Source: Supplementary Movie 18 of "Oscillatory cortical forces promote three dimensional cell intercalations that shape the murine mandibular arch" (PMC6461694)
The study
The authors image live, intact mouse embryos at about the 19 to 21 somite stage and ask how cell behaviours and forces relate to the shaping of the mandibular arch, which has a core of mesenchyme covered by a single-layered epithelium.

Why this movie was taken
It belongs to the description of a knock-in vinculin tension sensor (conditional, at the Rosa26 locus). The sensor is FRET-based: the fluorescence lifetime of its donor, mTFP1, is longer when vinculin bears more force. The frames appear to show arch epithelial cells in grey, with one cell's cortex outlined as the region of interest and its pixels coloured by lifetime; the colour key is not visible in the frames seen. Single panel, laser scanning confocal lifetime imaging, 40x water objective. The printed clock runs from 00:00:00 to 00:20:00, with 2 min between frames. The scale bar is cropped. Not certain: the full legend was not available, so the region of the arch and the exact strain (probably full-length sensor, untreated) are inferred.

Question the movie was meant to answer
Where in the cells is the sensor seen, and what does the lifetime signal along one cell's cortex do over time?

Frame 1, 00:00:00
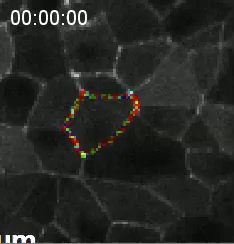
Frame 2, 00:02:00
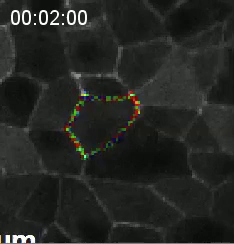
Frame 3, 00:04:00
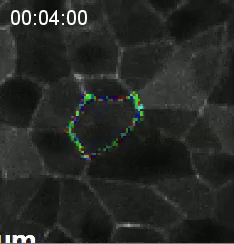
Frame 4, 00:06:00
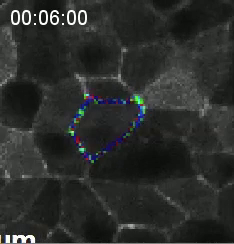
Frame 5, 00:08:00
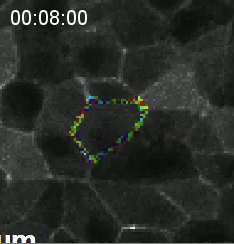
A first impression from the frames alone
An apparent four-cell vertex persists for 20 min without resolving. Seen: the right border of the small cell and the left border of the bright cell converge on the outlined cell's upper-right corner, so four cells seem to meet at or very near one point, with sensor-bright pixels there. It neither opens into a visible new junction nor collapses back. Known: four-cell vertices are intermediates of neighbour exchange, and their resolution depends on cortical tension and adhesion. Inference: this may be a stalled or slow intercalation with vinculin-reinforced junctions. The notes describe only conserved neighbours and do not mention this arrangement. The limit is resolution: a short junction one or two pixels long would look the same, and the outline covers part of it.

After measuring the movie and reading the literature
Four cell corners stay close for 20 minutes
In the covering layer of one mouse embryo's jaw arch, four cells meet at nearly one spot that neither visibly opens nor closes over 20 minutes, but the picture is too coarse to tell a true four-cell meeting point from two ordinary corners joined by a very short edge.

When epithelial cells swap neighbours, the edge between two cells shrinks to a point, four cells briefly meet, and a new edge opens. The first reader saw four cells meeting at one corner and suggested a stalled swap reinforced by vinculin. This is one corner of one cell in one movie, and the tests that would settle it, a membrane stack and a longer film, cannot be run here.

The arrangement is there. In 11 of 11 frames the borders of the small, upper-right and bright cells run together just above the outlined cell's upper-right corner. After drift is removed it does not visibly change.

Whether it is one vertex is not shown. Borders are about 5 movie pixels wide. The two uncoloured borders cross 3.2 +/- 1.1 pixels above the crossing of the two outline edges, with the same sign in 11 of 11 frames and no trend (p = 0.45). In simulations the method returned -0.6 for a true four-way point and 3.5 for a 4-pixel edge. An outline drawn inside the cell could fake this, so I looked for leftover border signal outside it: outer exceeded inner in only 3 of 11 frames on each of the two edges used, although in 9 of 11 on an edge not used. The data lean towards two ordinary corners joined by a very short edge, but the gap is below the border width and the placement test has no positive control.

'Stalled' is untested: no edge shrinks into the corner or grows out of it. Reinforcement came out against in this movie. In uncoloured pixels the corner (85.6) is at the low end of other nodes (85-121), a second four-border node is dim (56.6), and the corner's colour is longer-lifetime than the rest of the outline in 7 of 11 frames. Coloured pixels do make it the brightest node, by 2 units.

No other movie can test it. The paper reports tetrads and T1 exchanges as angles and VinTS as per-cell lifetimes; Fig. 4b appears to show this corner without comment. Persistent fourfold or higher vertices are described in flies, and vinculin at three-cell and multicellular junctions in live mouse neural plate.

Best reading: a close pair of ordinary corners, about 60%; a true four-cell vertex, about 30%; a section or outline effect, about 10%. Even a true persistent vertex would match known behaviour, so interest is low.

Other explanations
1. True four-cell vertex stable for 20 min, paused or resting; about 30%. For: never resolvably split; fourfold or higher vertices lasting 15-40 min are described in flies. Against: constant 3.2 px offset, 11/11 frames. No edge is seen shrinking into it or growing out of it, so 'stalled' is untested. A second four-border node (2 such nodes in one field) suggests these are not rare.
2. Oblique optical section or outline effect; about 10%. For: single section, redrawn pixels at the node. Against: same geometry in all frames, uncoloured borders converge too, no inward outline shift seen.
3. Vinculin-reinforced four-cell vertex: came out against in this movie, n=1 corner. Uncoloured brightness (85.6) is at the low end of the comparison nodes (85-121), the second four-border node is dim (56.6), and hue is longer-lifetime in only 7/11 frames. For it: with coloured pixels included, the corner is the brightest node measured, by a margin of 2 units.

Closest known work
Nearest: PMC12767355 (opened, passages): live mouse neural plate, GFP-vinculin from R26 enriched at tricellular junctions, vinculin recruited to and needed at multicellular junctions. Same protein and locus; different tissue, and no tension sensor in the passages read.
PMC11500814 (opened, passages): states that fourfold vertices can be stable for long times in vivo and that vertices of four or more cells persist 15-40 min in fly axis elongation. Same phenomenon and time scale, different animal.
PMC6461694 (opened, source): same tissue, tetrad angles, not persistence.
PMC8211246 (opened, passages): T1-delay vertex model; cites arrest at four-fold vertices with vertex-trapped Canoe.
PMC6894751, PMC6037471, PMC3274502 (not opened, search results only): fly tricellular adhesion, vertex sliding, mouse visceral endoderm rosettes.
Left as new: only that one such arrangement is seen in mouse mandibular epithelium for 20 min, if it is a true vertex, which is not shown.

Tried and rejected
Single-line fits of the small cell's right border against the outline's top edge gave 5.3 +/- 1.9 px; not used as a length because the outline curves up at the corner, but this too is not zero. Minimum-channel brightness was dropped because colouring lowers it on the outline only; replaced by uncoloured pixels, which at the target are few (about 30 against 81 elsewhere), so its value is a coarse estimate. Hue was averaged with intensity weights as a proxy for lifetime, not converted to ns. The outline placement test gave 9/11 outer-brighter on the lower-right edge, which could mean an inward shift there; that edge was not used in the fit. The upper node at (173,43) was not fitted. Vertex frequency in Movie 5 was not counted because the rendering is too coarse.

